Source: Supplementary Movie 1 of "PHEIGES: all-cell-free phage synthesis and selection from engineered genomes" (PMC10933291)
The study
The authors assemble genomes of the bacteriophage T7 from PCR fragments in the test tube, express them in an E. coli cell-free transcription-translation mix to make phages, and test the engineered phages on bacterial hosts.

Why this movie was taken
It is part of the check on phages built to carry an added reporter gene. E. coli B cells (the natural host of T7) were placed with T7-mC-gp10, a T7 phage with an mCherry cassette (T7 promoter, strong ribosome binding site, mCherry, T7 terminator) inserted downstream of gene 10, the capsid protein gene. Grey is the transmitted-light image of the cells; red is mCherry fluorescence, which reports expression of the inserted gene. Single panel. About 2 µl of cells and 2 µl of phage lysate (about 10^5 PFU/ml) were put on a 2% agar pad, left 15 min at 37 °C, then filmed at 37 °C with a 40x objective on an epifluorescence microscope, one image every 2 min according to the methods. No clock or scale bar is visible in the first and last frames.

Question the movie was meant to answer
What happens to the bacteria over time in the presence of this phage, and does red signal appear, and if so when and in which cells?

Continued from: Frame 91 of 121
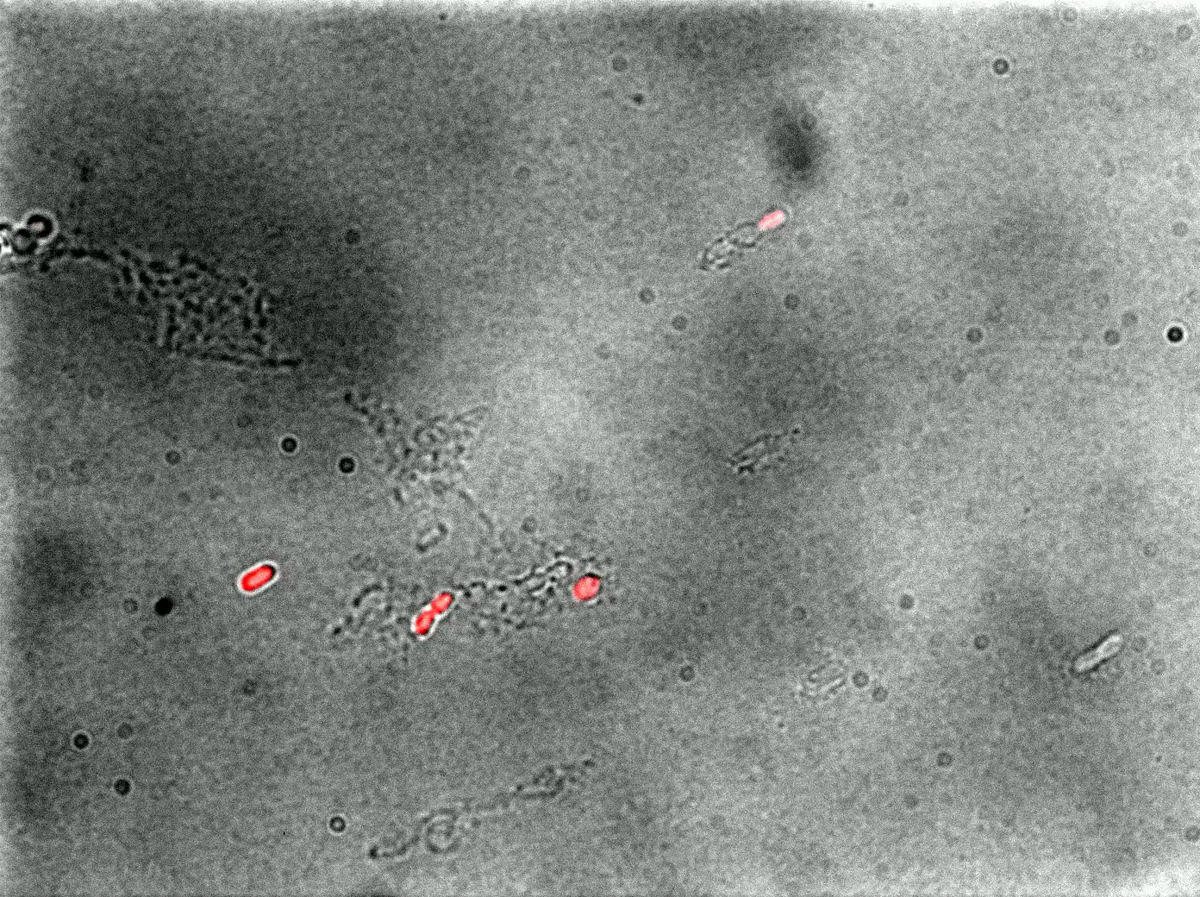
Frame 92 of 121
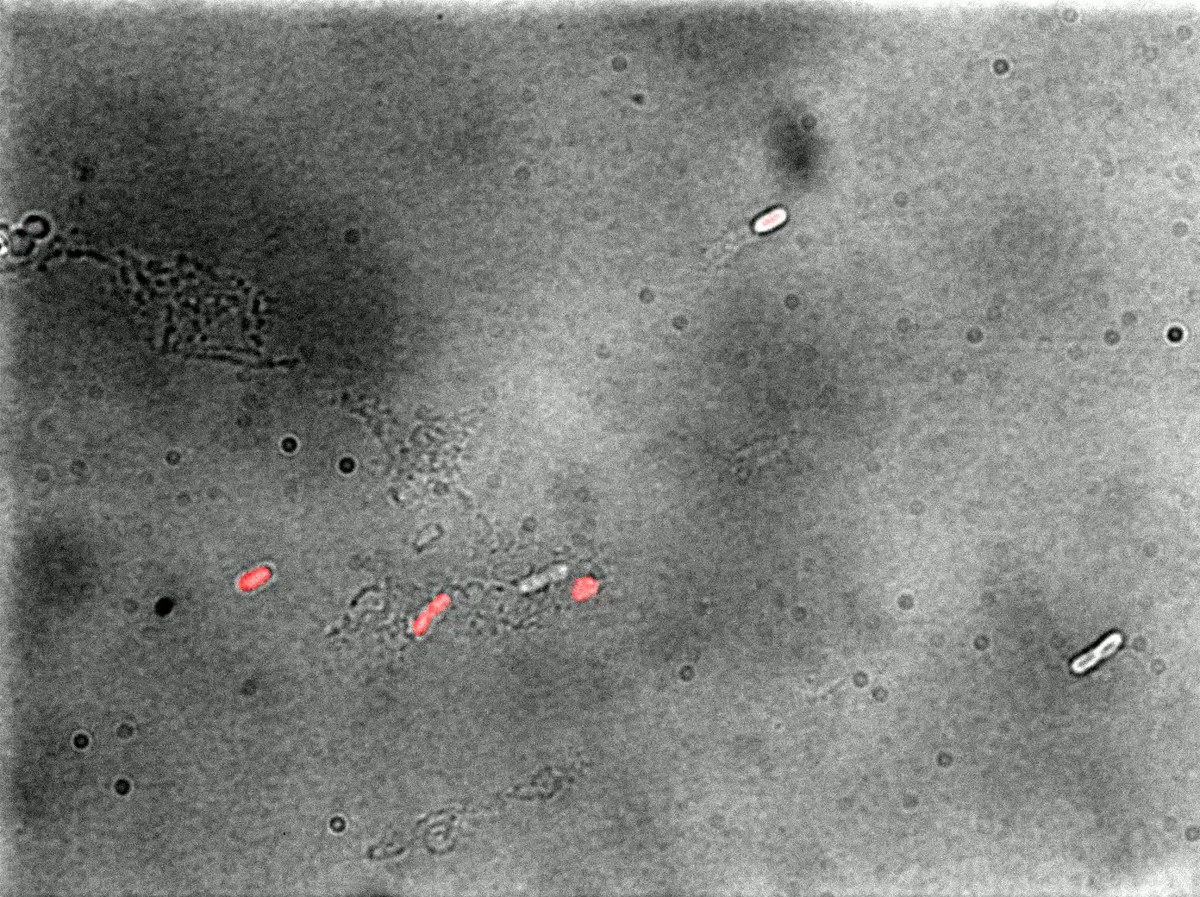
No new lysis is evident in this interval. Instead, a focus shift shows which cells still hold their contents. The right-edge cell reappears bright and sharply bordered with a mid-cell constriction, so it is almost certainly intact. It had probably started dividing, and without visible mCherry it may be uninfected, early in infection or below detection.

The unlabelled constricted cell beside the rounded central cell also returns as a continuous body, so it too has stayed closed. It is greyer than the right-edge cell, which may mean diluted or partly leaked cytoplasm, though local focus could contribute.

The upper-right rod keeps a firm outline. Its mCherry looks weaker, but its bright transmitted image could mask the signal, so leakage or shut-off cannot be inferred. The isolated rod, labelled constricted pair and rounded cell all retain mCherry, so their membranes probably still hold protein. In the left cluster, the domed cell that lost most of its signal still stands as a ring. The debris mats stay in place, unlabelled.

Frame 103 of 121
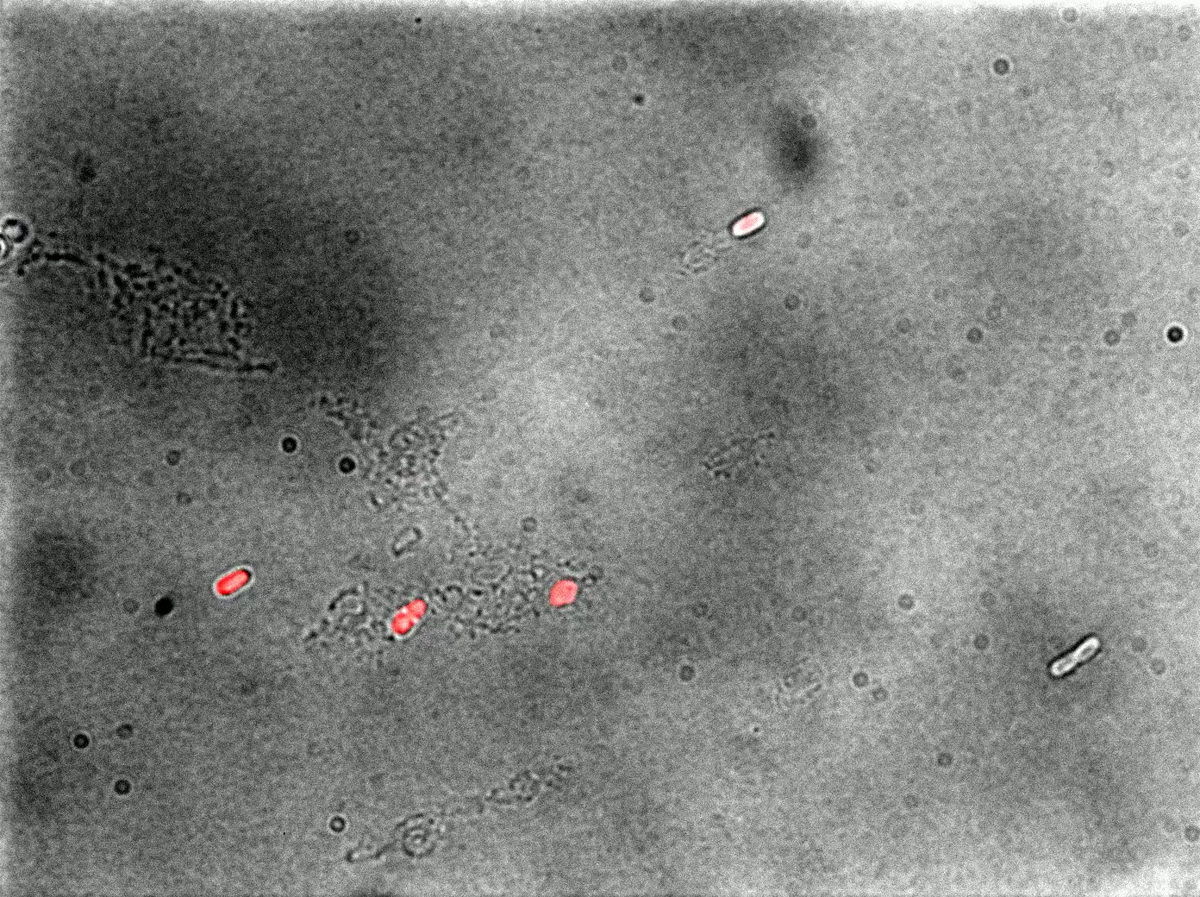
The unlabelled central cell finally lyses, and in two steps. Between frames 96 and 97 its grey, constricted rod becomes a short, broad, pale body, so its wall has probably given way and its two halves have merged into one. This body stays bounded for about three frames and shows a faint trace of mCherry at frames 99-100, then breaks into granules by about 102. Late T7 genes had therefore probably been read there, with too little mature reporter to see before the end. The mCherry-bearing rounded cell beside it stays closed.

The labelled constricted pair is losing its rod shape: between frames 99 and 102 it becomes about 15% shorter and 20% broader, most visibly in its lower half, yet both halves keep mCherry and the constriction between them. Endolysin has probably weakened the wall while the membrane still holds protein.

The upper-right rod's mCherry looks stronger at frames 101-103 as its glare fades, so the last dip was masking rather than shut-off. The isolated rod and rounded central cell also remain labelled. The right-edge cell becomes greyer around frames 101-103 with its outline whole, most likely focus; it still lacks visible mCherry. The left cluster's domed cell remains a closed ring, now at the edge of view.

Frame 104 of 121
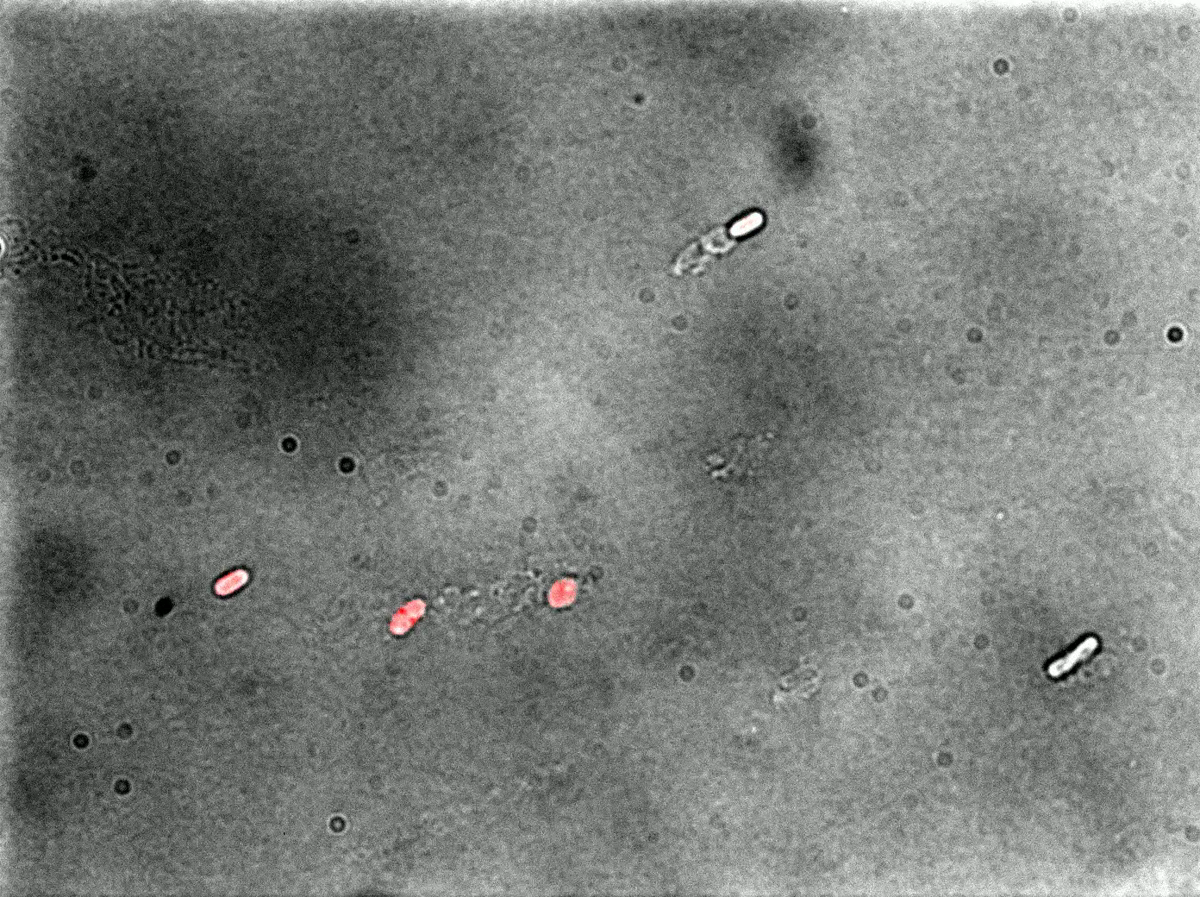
No cell clearly lyses in this interval, and the focus shift again helps separate intact cells from weakened ones. The right-edge cell turns bright and firmly bordered, so its recent greying was defocus rather than a leak. It still shows no visible mCherry. The isolated rod and upper-right rod gain the same strong borders, which suggests dense cytoplasm behind sound envelopes. Their mCherry looks paler, but the brighter transmitted image could wash it out, so this is not evidence of lost protein.

The constricted pair and rounded central cell lack that sharp dark border, in keeping with softened walls and perhaps diluted cytoplasm, yet both retain mCherry. Their membranes therefore probably still hold protein. The pair's waist is less distinct, but focus could hide it, so fusion or further swelling cannot be claimed.

The left cluster's domed cell and the small empty shell above the constricted pair fade along with the nearby debris, in step with focus. The domed cell is also about to drift out of view, so its final fate will not be seen. Beside the upper-right rod, remnants of its lysed neighbours sharpen, still stuck in place and unlabelled.

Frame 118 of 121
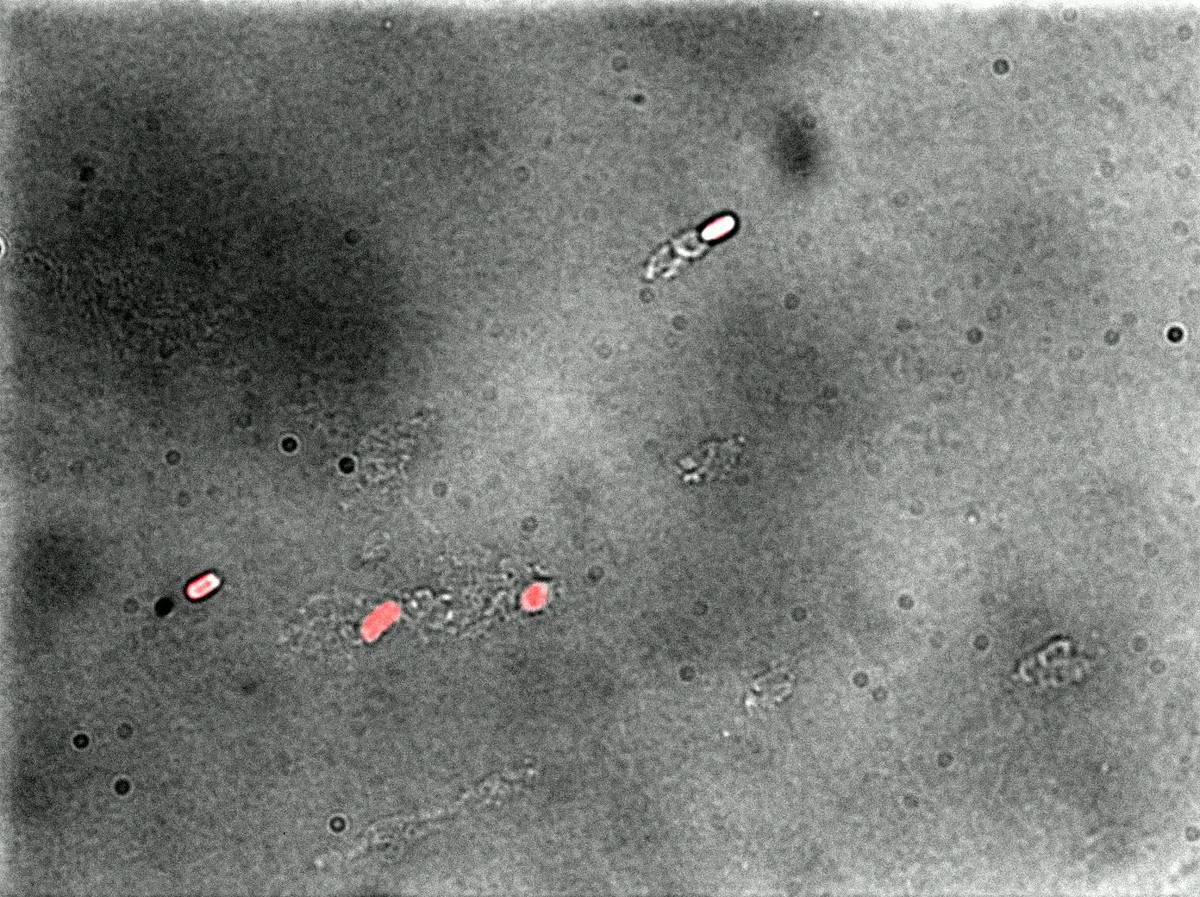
The right-edge cell, the last intact survivor in view without visible mCherry, finally lyses: it stands bright and sharply bordered at frame 113, is an empty, crumpled shell at 114, and leaves only granules by 116. Focus cannot explain this, since the other rods keep firm outlines. Both halves of this constricted cell are lost together, so they probably still shared a cytoplasm, although two synchronously infected daughters would look the same. It showed no reporter through the earlier stretches when its image was dim enough to reveal one, so T7 probably reached it late and lysed it before enough mCherry matured.

The four cells still standing in view all have mCherry, though only traces show in the upper-right rod beneath its glare. That fits stalled or slow lysis, which leaves the reporter time to build up. The constricted pair changes most: by frame 105 its waist is gone and it is one broad, evenly labelled body, which it remains. Its two halves probably merged as the dividing wall gave way, so the septum had not fully closed or was dissolved, yet the membrane still holds protein. The rounded central cell also stays closed. The left cluster's rounded cells have drifted out of view.

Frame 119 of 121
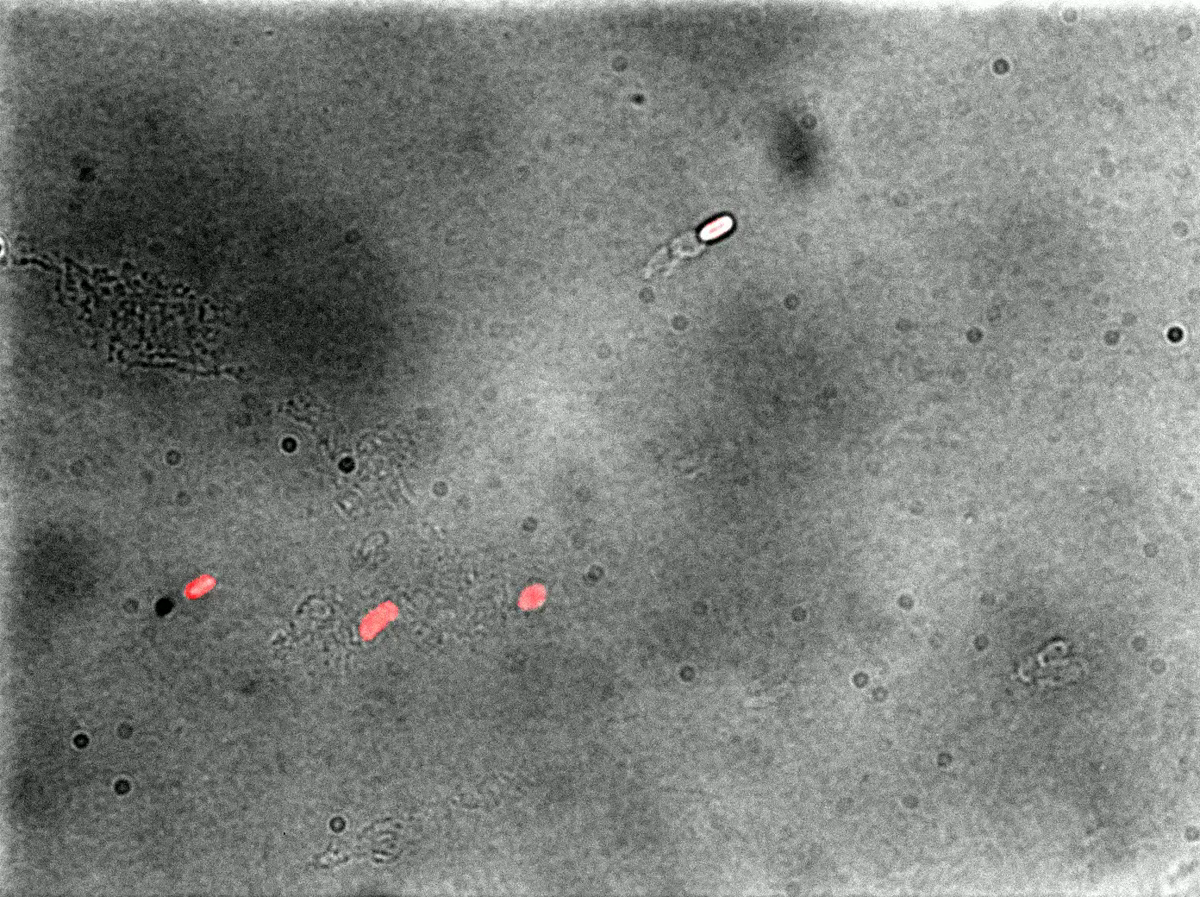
No further cell lyses here: the same four mCherry-bearing cells still stand, so their membranes probably still hold the reporter. A focus shift brings the remains of the adjoining block back into view as a mat of granules with its straight trail, about two and a half hours after its last rod burst. Its envelope fragments therefore stay on the pad without visible mCherry. The left cluster has drifted out of view, so the fate of its last rounded cells is not recorded.

The isolated rod loses its dark border and bright core, but its length hardly changes and mCherry now fills it evenly. Defocus explains this better than a sudden leak, which should have dimmed the reporter. It also supports the idea that a bright transmitted image masks mCherry, so the apparent gain need not be new synthesis. The upper-right rod, still bright and sharply bordered, may likewise hold more mCherry than its faint streak suggests. The merged pair and rounded cell are essentially unchanged, consistent with stalled or slow lysis.

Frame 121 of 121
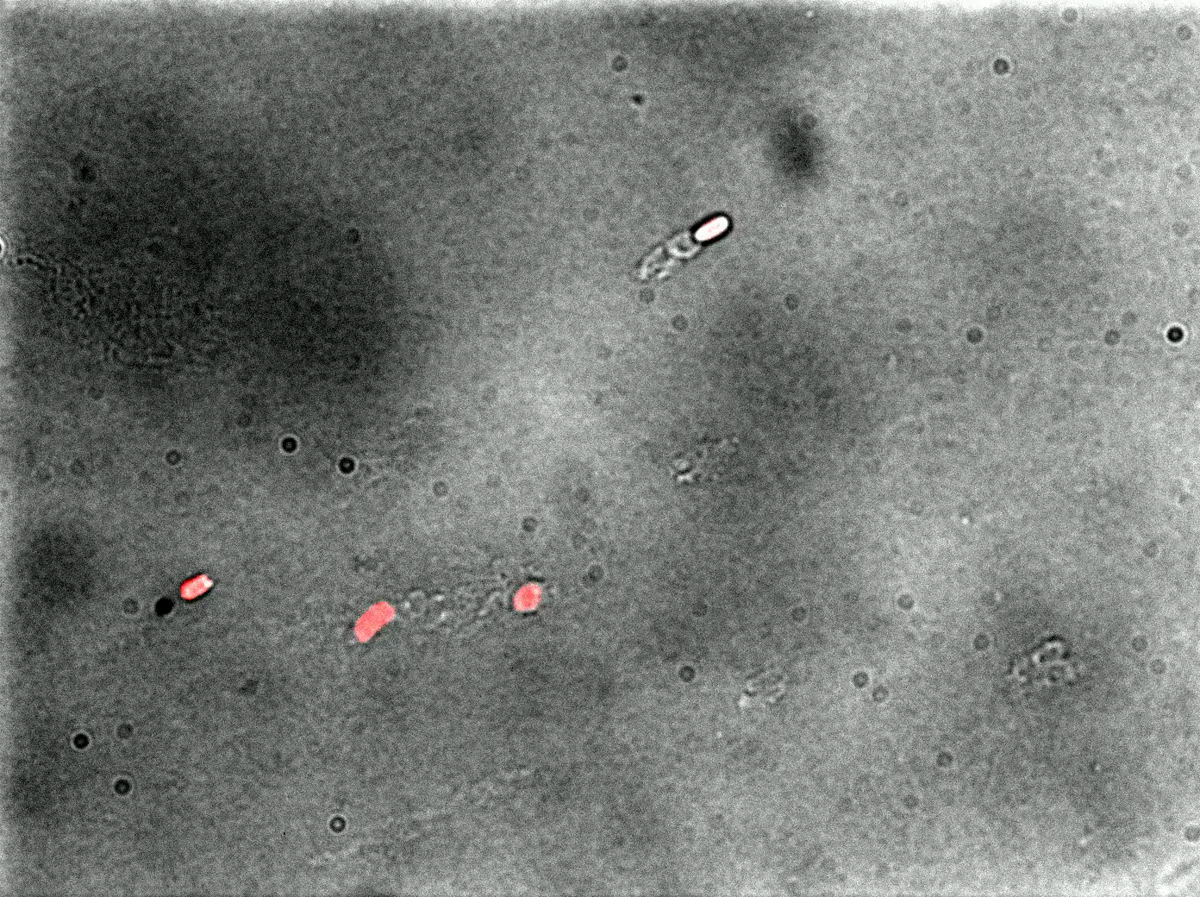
No cell lyses over the last two intervals, and the movie ends with four closed bodies in view that all hold mCherry: the isolated rod, the merged constricted pair, the rounded central cell and the upper-right rod. The isolated rod regains part of its dark border at roughly unchanged length, so its contents have probably not leaked. The same focus shift reveals granular remains where the right-hand groups burst, still in place and without visible mCherry.

Over a nominal four hours, the bacteria never clearly grew, and nearly all that stayed in view lysed, starting around 20-30 minutes and mostly without detectable reporter. mCherry first showed as a trace near 75 minutes in two pale rounded cells that later burst, and became clear only from about 100-120 minutes, in a few late-lysing cells. Late T7 genes were therefore expressed there, probably with lysis slowed enough for the protein to mature. These cells retain protein but are unlikely to be viable; why their lysis stalled, perhaps through exhausted metabolism, remains a guess.

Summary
T7 turns E. coli into a phage factory: its own RNA polymerase transcribes late genes, then lysis proteins open the envelope to release progeny. Here mCherry sits behind a T7 promoter after the capsid gene, so it reports late expression only if the cell stays closed long enough for the protein to mature, about an hour or more in other E. coli strains (PMC3796512), against a usual T7 lysis time near 15 minutes (PMC8365609). At the start, after about 15 minutes of contact, every rod was intact and unlabelled. At a nominal two minutes per frame, single cells began disappearing at about 20-30 minutes. Lysis then ran through the groups, sometimes removing several cells almost together; some swelled first, probably because endolysin had weakened the wall. By about 100 minutes (frame 50) few rods remained, beside granular debris. A trace of mCherry appeared near 75 minutes in two pale rounded cells, which burst by frame 43. It became clear in a few survivors at about 100-120 minutes and in the upper-right rod near 155. Some labelled cells then lysed and lost their signal. The last unlabelled rod in view burst at about 225 minutes (frames 113-114), leaving four mCherry-bearing bodies in view at 240; the left cluster's rounded cells had drifted out of view.

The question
The bacteria lyse almost completely, and mCherry does appear, but late and in a minority. Frames 1, 26 and 50 show the collapse largely without reporter; frame 38 has a trace in two rounded central cells and frame 50 a faint tint in the isolated rod. Frames 60, 86, 92 and 121 show signal in late survivors: the isolated rod, the constricted pair, the rounded central cell, the upper-right rod and, until about frame 88, a rounded cell of the left cluster. The upper central pair was also labelled before lysing at frames 62 and 64. The movie answers clearly what happens and which cells light up, but only partly when expression starts, because a bright transmitted image can hide weak signal. Early victims imaged without such glare also show none, so most cells do burst before visible reporter. Without a phage-free or wild-type control, attributing the lysis to this phage is well supported but inferred.

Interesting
1. Visible mCherry goes with late lysis. Delayed lysis may let the reporter mature, or stressed cells may be infected late. The right-edge cell is an exception: it lasted to frame 113 with no signal, so surviving long is not enough. The pattern is clear but the cause uncertain. A faster-maturing reporter, a separate fluorescence channel and a lysis-delayed T7 mutant would help; a holin-deleted T7 lyses later, after swelling at the poles (PMC8365609).

2. Some cells round up yet stay closed. One in the left cluster domed at frame 14, gained mCherry at frame 80 and kept it until about 87, nearly two and a half hours after rounding, then lost it over two frames while its ring remained. The central one rounded at frame 74 and still held mCherry at 121, and the constricted pair merged into one broad body by 105. The wall has probably yielded while a membrane still holds protein; I am fairly confident of retention, less of mechanism. Wall and membrane dyes, propidium iodide and endolysin or holin mutants could test this.

3. Survivors never clearly grew, and the right-edge cell kept its waist from about frame 61 to at least 103 without separating. Infection may have halted growth, or the pad may lack nutrients. The absence of clear growth is fairly certain, the reason is not. Phage-free cells on this pad and on nutrient pads would separate these explanations.

